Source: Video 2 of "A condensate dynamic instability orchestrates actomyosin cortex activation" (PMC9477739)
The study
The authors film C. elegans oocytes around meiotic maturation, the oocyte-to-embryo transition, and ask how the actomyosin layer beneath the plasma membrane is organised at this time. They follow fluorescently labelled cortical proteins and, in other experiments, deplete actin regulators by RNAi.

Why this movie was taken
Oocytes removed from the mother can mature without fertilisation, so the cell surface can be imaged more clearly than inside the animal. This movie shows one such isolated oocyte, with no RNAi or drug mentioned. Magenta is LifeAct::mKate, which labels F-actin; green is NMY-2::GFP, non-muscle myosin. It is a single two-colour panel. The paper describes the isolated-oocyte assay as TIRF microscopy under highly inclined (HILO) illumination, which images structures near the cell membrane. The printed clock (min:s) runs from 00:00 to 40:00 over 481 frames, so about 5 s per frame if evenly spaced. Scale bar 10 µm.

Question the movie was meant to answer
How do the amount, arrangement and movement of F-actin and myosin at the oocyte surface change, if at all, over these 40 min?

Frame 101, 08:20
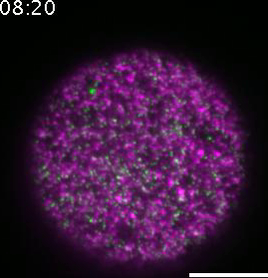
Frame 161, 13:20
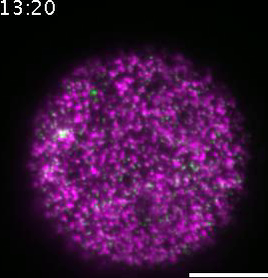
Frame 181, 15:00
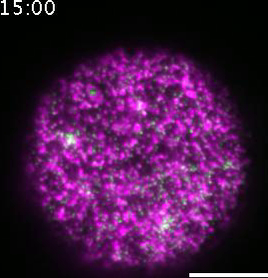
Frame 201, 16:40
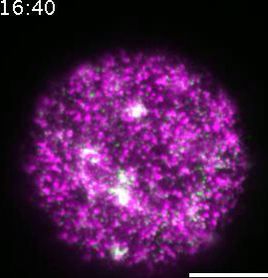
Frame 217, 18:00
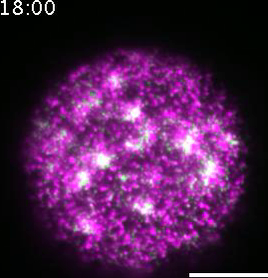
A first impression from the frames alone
NMY-2 puncta seem to lie in gaps between actin foci during the foci phase. Frames: from about 08:00 to 13:40 many remaining NMY-2 puncta in the close-ups sit in dim gaps beside the F-actin foci, whereas after 16:00 the densest NMY-2 overlaps the densest F-actin. Mean NMY-2 falls over the same period. Established: branched Arp2/3 networks can be poor substrates for myosin II in other systems. Inference: the foci may actively exclude or displace myosin, so the switch to mixed patches would be a change in network type as well as amount. The impression is by eye and two-colour offset could contribute.

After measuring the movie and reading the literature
Myosin spots do not avoid early actin foci
In one maturing worm oocyte, small myosin spots looked as if they sat in the gaps between early actin foci, but measurement finds no avoidance: they overlap actin slightly more than chance, perhaps only through colour leakage, until both proteins gather in the same contractile patches.

First, what is missing: no raw data, bead registration or Arp2/3 depletion with NMY-2 is available, so mechanism is untested. The evidence is one oocyte, plus one SIM movie at a later stage.

As a C. elegans oocyte matures, its surface fills with F-actin foci before a contractile layer forms. The first reader thought that NMY-2 puncta lie in gaps between these foci from 08:00 to 13:40, and proposed that branched actin excludes myosin.

The pixels do not show this. Correlation between LifeAct and NMY-2 is negative in 0 of 481 frames and averages 0.26 during the foci phase, against shifted controls near zero (SD 0.03-0.04); coarser scales are positive too. The peak is at zero shift within 0.25 um. NMY-2 is raised at foci, with no surrounding hole or depleted core. Of 4,124 punctum detections, 27% lie on below-median actin, against 50-51% in shifted controls. By the reader's own criterion the claim fails.

Could compression hide exclusion? I destroyed the true relation by rotation, removed NMY-2 at foci and re-encoded. Removing 25, 50 or 100% gave -0.13, -0.30 and -0.55; with the largest bleed-through tried, 25% gave +0.14, below the measured 0.24. Strong exclusion is ruled out; a mild effect is unlikely but possible.

The opposite claim is not secure either. Leakage and bleed-through with no true relation give 0.16-0.28, so the weak positive value may be technical. Correlation also dips from about 0.24 to 0.20 as foci appear.

In Video 7, condensates carry almost no NMY-2, but puncta occur within 0.3 um at chance frequency (186 vs 177). Other cut-offs agree (ratios 0.88-1.16). Against simple independence, puncta are sparser 0.5-1 um away (0.74-0.87), green around condensates is below control, and the innermost 0.1 um has 14 vs 20. WSP-1, a known component, gives 0.68-0.83 in Video 3.

Two parts hold. Mean NMY-2 falls from 51 to 29 and recovers, which argues against bleaching. Overlap then rises to 0.53 and 0.66, too steeply for bleed-through (slope 0.13 to 1.05). Gathering of actin and myosin in contractile patches is expected biology.

The gap impression probably reflects contrast: green stands out over dim magenta (inference). The text, supplements and figures examined do not describe NMY-2 relative to condensates. The nearest statement is that formin CYK-1 is absent from condensates but present in pulses. What remains is a null result.

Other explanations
1. Strong active exclusion by branched-actin foci (first reader's reading). About 3%. For: NMY-2 falls as foci strengthen; correlation dips slightly at onset; branched networks hinder myosin motion in vitro. Against: no negative frame, no depleted core; simulated 50-100% exclusion stays at or below -0.04 even with 13% bleed-through, against a measured +0.24 in the same pipeline.
2. Mild exclusion (25% or less) masked by leakage and bleed-through. About 10%. For: 25% loss plus 13% bleed gives +0.14; innermost bin 14 vs 20 in Video 7. Against: still below +0.24; 13% is near the ceiling set by green/magenta at bright foci (10th percentile 0.115). Not strictly excluded.
3. Channel offset creating a false gap pattern. About 2%. Against: peak at zero shift; no gap pattern is measured.
4. The whole foci-phase positive correlation is leakage or bleed-through (a sub-case of the best explanation). About 40%. For: simulations match it. Against: NMY-2 30 s earlier correlates better than 30 s later (0.19 vs 0.13, frames 126-165), unexpected from simple leakage. It cannot explain later overlap: slope 0.13 rises to 1.05.
5. Bleaching explains the NMY-2 drop. About 5%. Against: NMY-2 recovers.

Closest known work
PMC9477739 (source; passages read), nearest. Same: these oocytes, foci then contractile cortex, and the report that formin CYK-1 is absent from condensates and found in pulses. Differs: NMY-2 placement is not described. What is left: a null result on NMY-2 avoidance in one oocyte, supported by one SIM movie.
PMC11648614 (passages read). Same: N-WASP cortical condensates, reconstituted on bilayers. Differs: the passages found for myosin do not address exclusion.
PMC9669029 (passages read). Same idea: Arp2/3-branched networks inhibit myosin filament processivity in vitro. Differs: motion, not spatial exclusion; not oocytes.
Abstracts only, not opened: PMC7705106, PMC10569601, PMC5354522.

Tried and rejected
- First correlation script returned no output; replaced by a check.
- Green at condensate centres in Video 7 is an up-down dipole, probably chroma subsampling. Not read as myosin; binned data used instead.
- Lagged correlation as a leakage-free test: not decisive, LifeAct autocorrelation is about 0.96 after one frame.
- The green-speck mask in a check was mis-centred; repeated with the right centre, result unchanged.
- Anticorrelation at coarser scales: looked for and not found.
- Video 7 counts at 0.3 um repeated with three region cut-offs: ratios 0.88-1.16, no avoidance.

